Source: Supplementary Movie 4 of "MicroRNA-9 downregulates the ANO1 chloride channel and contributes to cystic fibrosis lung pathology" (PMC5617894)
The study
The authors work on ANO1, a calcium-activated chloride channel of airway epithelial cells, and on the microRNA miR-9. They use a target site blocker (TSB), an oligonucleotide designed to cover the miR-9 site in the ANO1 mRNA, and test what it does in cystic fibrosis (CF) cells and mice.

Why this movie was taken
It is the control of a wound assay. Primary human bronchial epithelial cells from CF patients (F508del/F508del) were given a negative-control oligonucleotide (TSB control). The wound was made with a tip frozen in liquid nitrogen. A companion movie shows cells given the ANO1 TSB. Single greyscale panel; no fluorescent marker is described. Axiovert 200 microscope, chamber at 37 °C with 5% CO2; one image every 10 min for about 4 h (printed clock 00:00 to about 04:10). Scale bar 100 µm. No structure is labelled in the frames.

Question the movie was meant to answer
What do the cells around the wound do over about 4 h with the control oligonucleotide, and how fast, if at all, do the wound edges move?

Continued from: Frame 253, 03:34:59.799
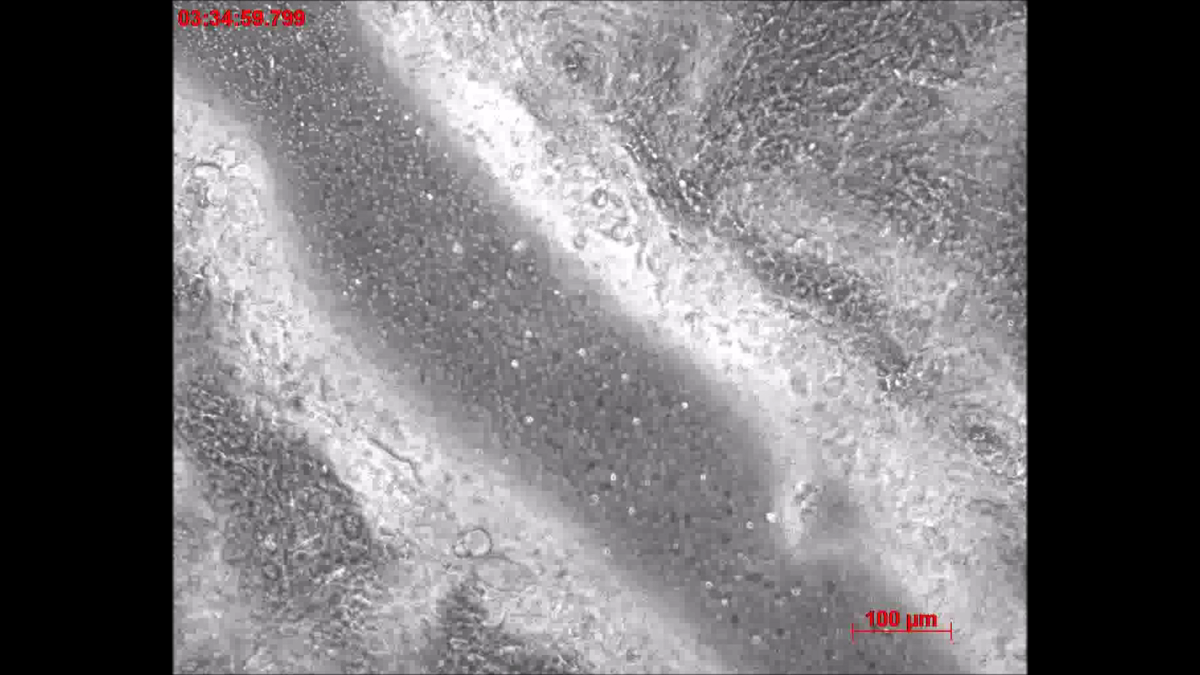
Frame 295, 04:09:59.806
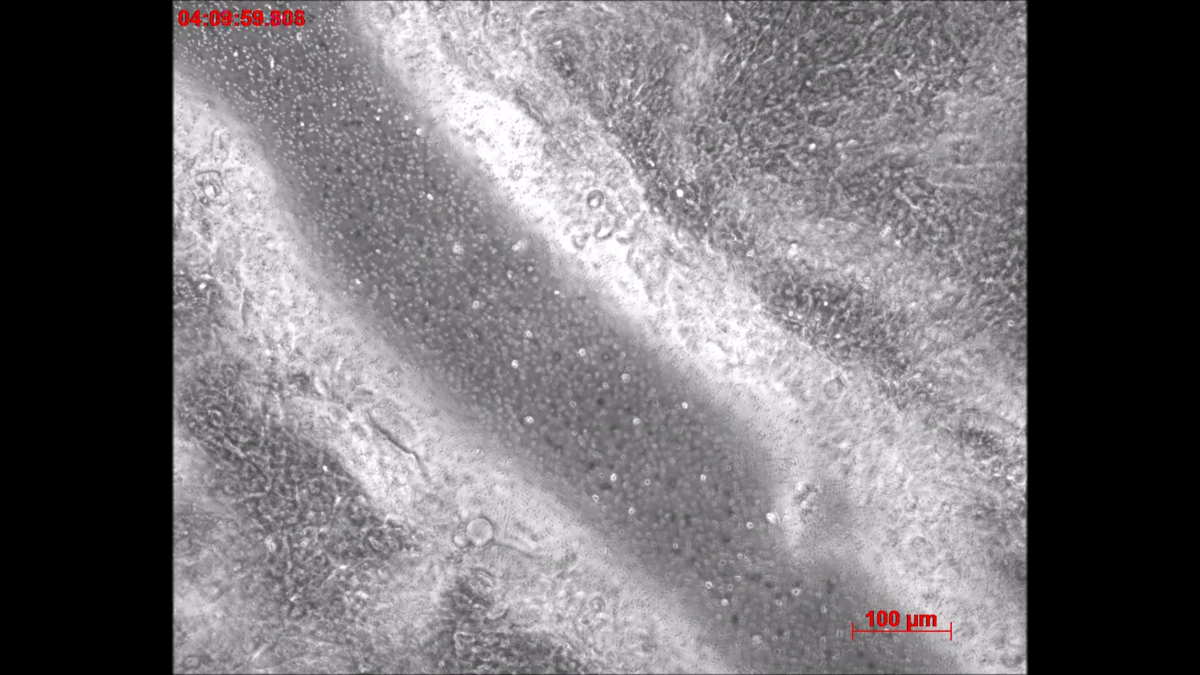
Both sides of the epithelium keep creeping into the wound. Over 35 minutes the lower-left round body and the slit-like fold ride about 7–9 µm inward, or 12–16 µm per hour, and the fold appears longer. The dense sheet behind them moves less, about 5 µm, while bodies on the filter stay put, so the marginal tissue is probably being stretched by hidden basal traction, although sharper focus may expose more of the fold. On the opposite side, round bodies gain about 3–5 µm and landmarks deeper in the sheet about 8 µm, so that tissue follows at a comparable pace.

Filter pores show more clearly, some as dark dots within the pale bands, as refocusing and easing compression restore detail. This argues against a thick cell layer there. The bands' inner limits move in as well, by about 5–18 µm on the lower-left side and 4–11 µm on the other, but their borders are diffuse and no lamellipodia are visible.

After just over four hours with control oligonucleotide, the wound remains open, about 180 µm wide. The tissue has advanced slowly and fairly steadily from both sides without closing the gap; whether relieving miR-9's hold on ANO1 speeds this needs the companion movie.

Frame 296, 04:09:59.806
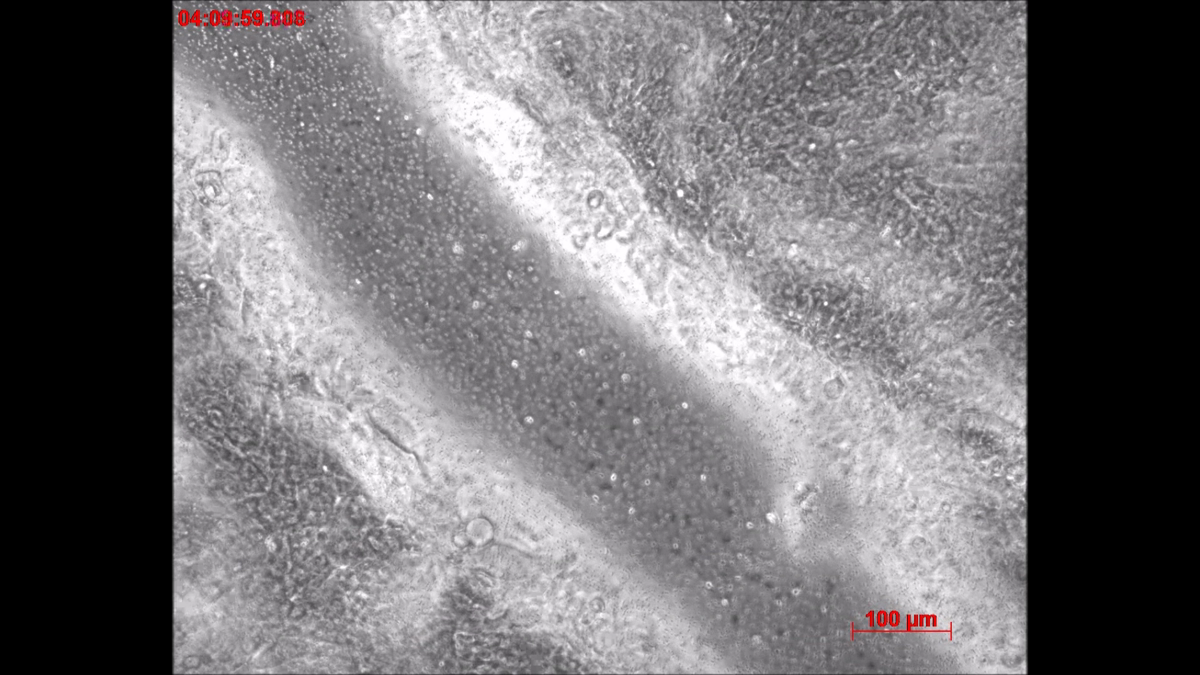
The epithelium shows no new behaviour here, because the clock has not advanced: the movie is holding its last image. The round bodies on both margins, the packed cells behind them and the bodies on the filter all match, so the stillness does not mean that migration has stopped. Slight differences in fine texture come from compression, not from cells.

The system therefore ends with cohesive tissue creeping in from both sides, at roughly 10–16 µm per hour. The strip without recognisable cells is still about 180 µm wide. Its diffuse limits were last approaching each other at about 30 µm per hour, so closure would need something like six more hours if that held. Frozen remnants or weak basal traction could each be limiting repair; a late start could not, since the tissue was already moving within the first half hour. These frames cannot separate the remaining causes or show how much is due to CF or miR-9.

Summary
The airway epithelium repairs itself by moving as a joined sheet. Cells are thought to grip the substrate at their base and pull neighbours along through junctions. At 00:00 freezing has left a strip about 250–285 µm wide without a recognisable sheet, flanked by pale bands and dense tissue. The bands spread quickly in the first 30 min, then draw back until about 01:15, leaving the strip about 245 µm wide on average. Such a rapid, partly reversed spread points to fluid settling, not crawling cells.

The tissue itself moves from the start. With the filter as reference, dense tissue and round bodies on both sides ride inward by 13–20 µm in the first 55 min and by about 35–50 µm more by 04:10. The two sides advance at similar speeds. From about 01:30 the lower-left band's inner limit follows the tissue, moving in by nearly 50 µm; the opposite limit moves by 4–33 µm, least at its upper end. The strip remains open, about 180 µm wide.

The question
Largely answered. With the control oligonucleotide, tissue on both sides moves cohesively toward the wound at roughly 10–20 µm per hour, about 20 in the first hour and nearer 10–15 later, with no clear lag. The wound does not close. Comparing 00:00, 00:55, 02:15 and 04:10 shows this best, using the round bodies, slit-like fold and dense patches against fixed bodies on the filter and allowing for a 10 µm field shift at 01:00. The strip's width before about 01:15 should not be used as a migration rate. The true leading edge is never resolved: no lamellipodia are visible, and focus changes blur the bands. In the companion movie with ANO1 TSB, the strip narrows more, by about 40% between 01:15 and 03:55 against about 27% here by 04:10. With one wound each, that cannot show what miR-9, ANO1 or CF contributes to the speed.

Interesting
1. Dense tissue some 200 µm behind the border advances nearly as fast as tissue near it, after a first half hour when, on the upper side, it moved about half as far. Movement may therefore spread backward from the margin and recruit many rows of cells. Moderate to high confidence for the joint movement, low for the backward spread. Labelled nuclei or membranes with velocity mapping would test it, as would disrupting junctions.

2. The pale bands spread tens of µm within minutes, retreat, then creep in. The companion movie shows the same early spread and a partial retreat, so this probably comes from the preparation, not the oligonucleotide. Early spread is probably fluid; later creep may be thin cells or simply tissue height changing. Moderate confidence for the first, low for the second. Live membrane and actin dyes, or confocal sections after fixation, would show whether cells lie there. Freezing cell-free filters would test the fluid explanation.

3. A slit-like fold lies parallel to the lower-left margin, moves with it and seems longer by 04:10, while late in the movie the dense sheet behind moves more slowly than the margin. It may mark tension between pulled marginal tissue and cells behind. Low confidence, since focus could expose more of the fold. Laser cuts measuring recoil, or myosin inhibition, would test this; viability dyes would show whether the fold and nearby round bodies are frozen remnants.

